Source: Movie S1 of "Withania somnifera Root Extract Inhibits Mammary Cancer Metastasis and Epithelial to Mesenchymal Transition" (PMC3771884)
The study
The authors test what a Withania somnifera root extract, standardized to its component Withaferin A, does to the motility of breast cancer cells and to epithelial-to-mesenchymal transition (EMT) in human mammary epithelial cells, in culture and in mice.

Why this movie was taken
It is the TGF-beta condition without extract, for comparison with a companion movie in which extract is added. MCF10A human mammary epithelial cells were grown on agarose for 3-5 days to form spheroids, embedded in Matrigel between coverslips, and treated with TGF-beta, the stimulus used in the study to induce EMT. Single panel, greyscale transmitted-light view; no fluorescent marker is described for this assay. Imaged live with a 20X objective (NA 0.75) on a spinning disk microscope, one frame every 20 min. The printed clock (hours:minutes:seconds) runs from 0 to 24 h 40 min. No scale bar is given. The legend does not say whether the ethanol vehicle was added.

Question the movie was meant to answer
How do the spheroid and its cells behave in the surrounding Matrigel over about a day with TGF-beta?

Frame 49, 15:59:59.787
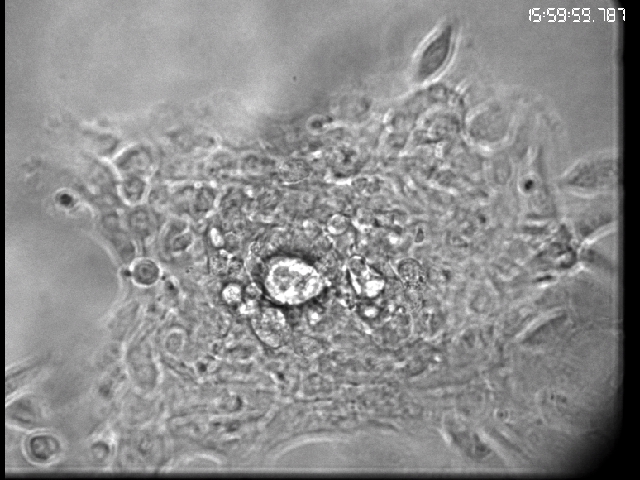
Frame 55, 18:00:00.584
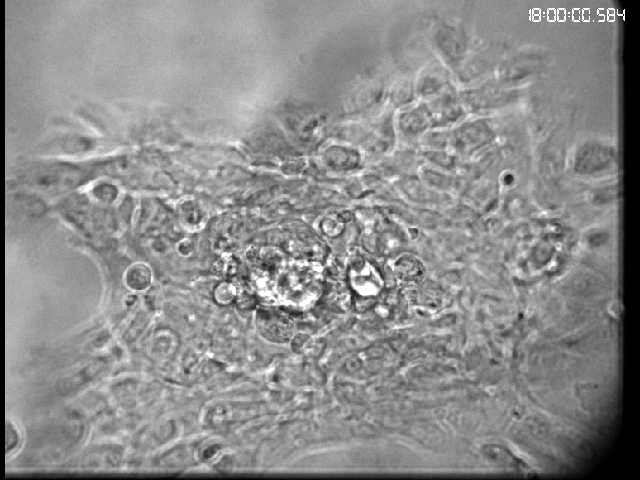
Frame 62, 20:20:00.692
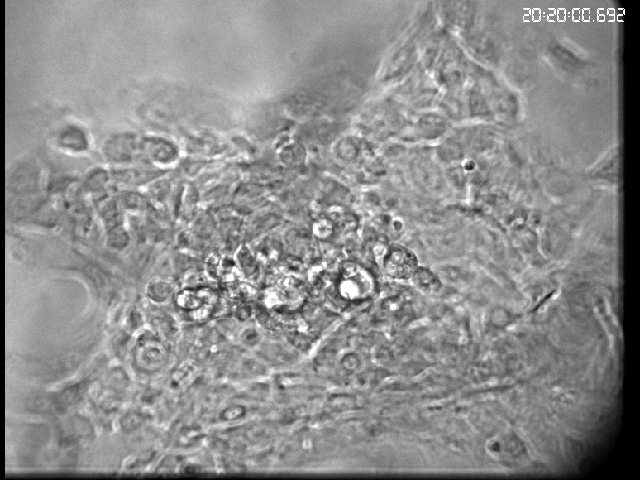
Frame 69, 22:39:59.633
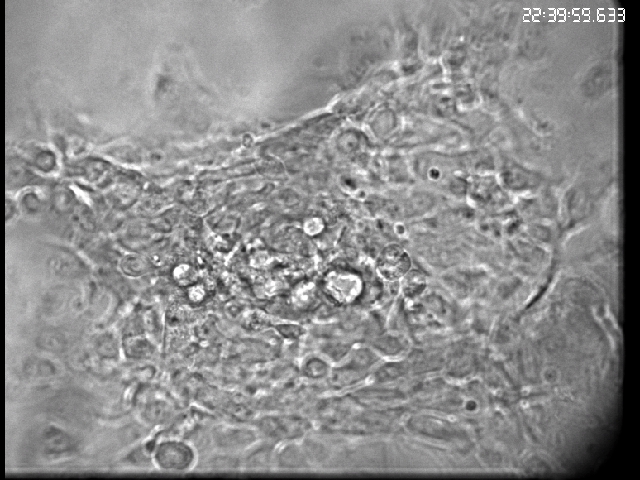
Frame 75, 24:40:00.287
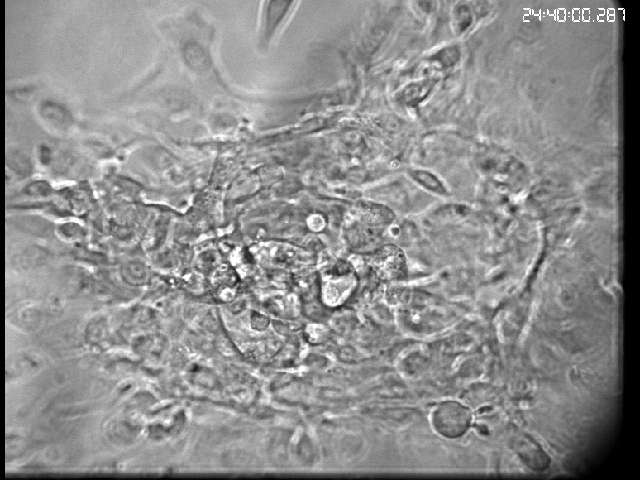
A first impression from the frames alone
Compact body carried inward at a nearly steady pace for hours through an outward-spreading sheet. Seen: the body is almost stationary at about 16:00-17:20. It then moves toward the core in a nearly straight line in every later sampled frame to 23:40, covering several of its own diameters. The refractile core bodies shift much less, and the sheet stays spread. Established: cells can move surface cargo rearward by actin flow and can pull matrix inward. Inference: the sheet may run a tissue-scale inward conveyor (dorsal flow, reeled-in matrix or recirculating cells) beneath its outward expansion. The steady pace and delayed onset go beyond the earlier note that it moved inward.

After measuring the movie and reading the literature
Two dark bodies move inward against spreading cells
As one clump of breast cells spreads outward, two small round dark bodies, perhaps dead or rounded-up cells, travel for hours back toward the clump, while the cell texture around them mostly stays put or moves slightly outward.

In this movie one MCF10A spheroid treated with TGF-beta spreads into a broad sheet. A small dark body in its right shoulder goes the other way. What drives it is untested: there is one focal plane, no death marker and no beads.

The body begins as a cell beside the smaller cluster that shrinks to a smooth, dark, haloed ball around frames 42-48. From frame 53 to 72 it covers 105 px net, leftward in 19 of 19 steps, and its distance to the core falls from 251 to 167 px. Background shift is at most 1.4 px and core patches move about 2 px per frame. Patches around it moved slightly outward (median +1.1 px/frame) while it moved inward at 4.5 px/frame; it was the more inward in 18 of 19 steps. Drift and whole-sheet translation are therefore ruled out.

A second body, at lower right, moves inward in 13 of 14 steps over frames 58-72, straight at the core, through surroundings that mostly moved outward. So the count is two bodies in one spheroid.

Much speaks against the wider reading. The first body was not waiting before frame 53: it had just travelled about 50 px upward along the sheet. Its pace is uneven, with a near-halt in frames 63-66, and its heading is about 28 degrees off the core. The neighbouring cluster also moved inward, by 28 px, until frame 63. What is probably the second body had earlier been carried outward beside a spindle cell. Of 21 late compact tracks, 7 moved outward by more than 10 px, 5 inward and 9 hardly at all. A steady sheet-wide conveyor is not supported.

My best explanation, at about 0.42, is that rounded, probably dead cells sit on the layer and are carried rearward locally by cells beneath. Engulfment, slow crawling, and towing by the merging cluster are not excluded. Gel being reeled in looks too slow alone: a lone body in the gel drifted inward at about 0.6 px/frame.

The source paper reports only invasion; Fig 4E shows stills with an unmarked dot at 20 h that may be this body. The supplements could not be displayed. The nearest known paper I opened, PMC11285874, describes rounded cells moving back to an aggregate's centre above an outward monolayer, on confining patterns, at ~15 um/h. With an assumed pixel size the bodies here move at 12-16 um/h. What is left as new is the occurrence in a freely spreading spheroid in Matrigel. Movie S2 forms no sheet and cannot test it.

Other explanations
1. Engulfed corpse, carried within or passed between cells (~0.2). For: it ends over a nucleus-like outline and fades in frames 72-75. Against: the 105 px run appears longer than one cell; no phagocytic cup resolved.
2. Active crawling by a small rounded live cell (~0.16). For: variable speed, transient bright extensions in frames 50-51 and 61-62. Against: mostly featureless and shrunken for hours. The first reader's own refutation condition (an actively crawling cell) is therefore not excluded.
3. Pulled by the inward-moving cluster or by gel being reeled in (~0.17). For: the cluster shifts 28 px inward in 53-63; a lone dark body in the gel drifts from r=277 to 246 over frames 1-50. Against: that is about 0.6 px/frame, some 7 times slower; the cluster stops by 63 while the body resumes after 66.
4. Stage drift, whole-sheet translation or tracking error (~0.02). Excluded by background, surround and every-frame views.
5. A steady, sheet-wide inward conveyor, as first proposed (~0.03). Against: the a check counts.

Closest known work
Nearest, opened in passages: PMC11285874, Confinement induces internal flows in adherent cell aggregates. Same: cells move outward along the surface while rounded, out-of-plane cells move back to the aggregate centre at ~15 um/h. Differs: S180 aggregates; inward flow reported on confining micropatterns and not in unconfined spreading. Left as new: two isolated compact bodies moving inward in a freely spreading MCF10A/TGF-beta spheroid in Matrigel, with height unknown.
PMC5299216 (opened in passages): bead on a 3T3 lamellipodium goes rearward with actin. Differs: one cell, 1 um bead, 46.6 nm/s (~168 um/h), over ten times faster.
PMC5691206 (not opened, abstract only): spreading aggregates take up microparticles at the monolayer edge; abstract reports no inward run.
PMC3022573 (not opened): mammary epithelial clearance of apoptotic cells in mouse; no transport in the abstract.
PMC13522565 (not opened): epithelial engulfment in zebrafish.

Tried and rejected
Stage drift and core translation rejected. Sheet-wide belt rejected on the a check counts (5 inward, 7 outward, 9 within 10 px, of 21 late tracks). Not used: patch registration in a check (index error), the Movie S2 speck and spheroid track (failed), optical flow at the body itself (wrong on some large steps). Not run: null test with random patches, other ring radii. Searches gave no closer match for dead cells carried across sheets.

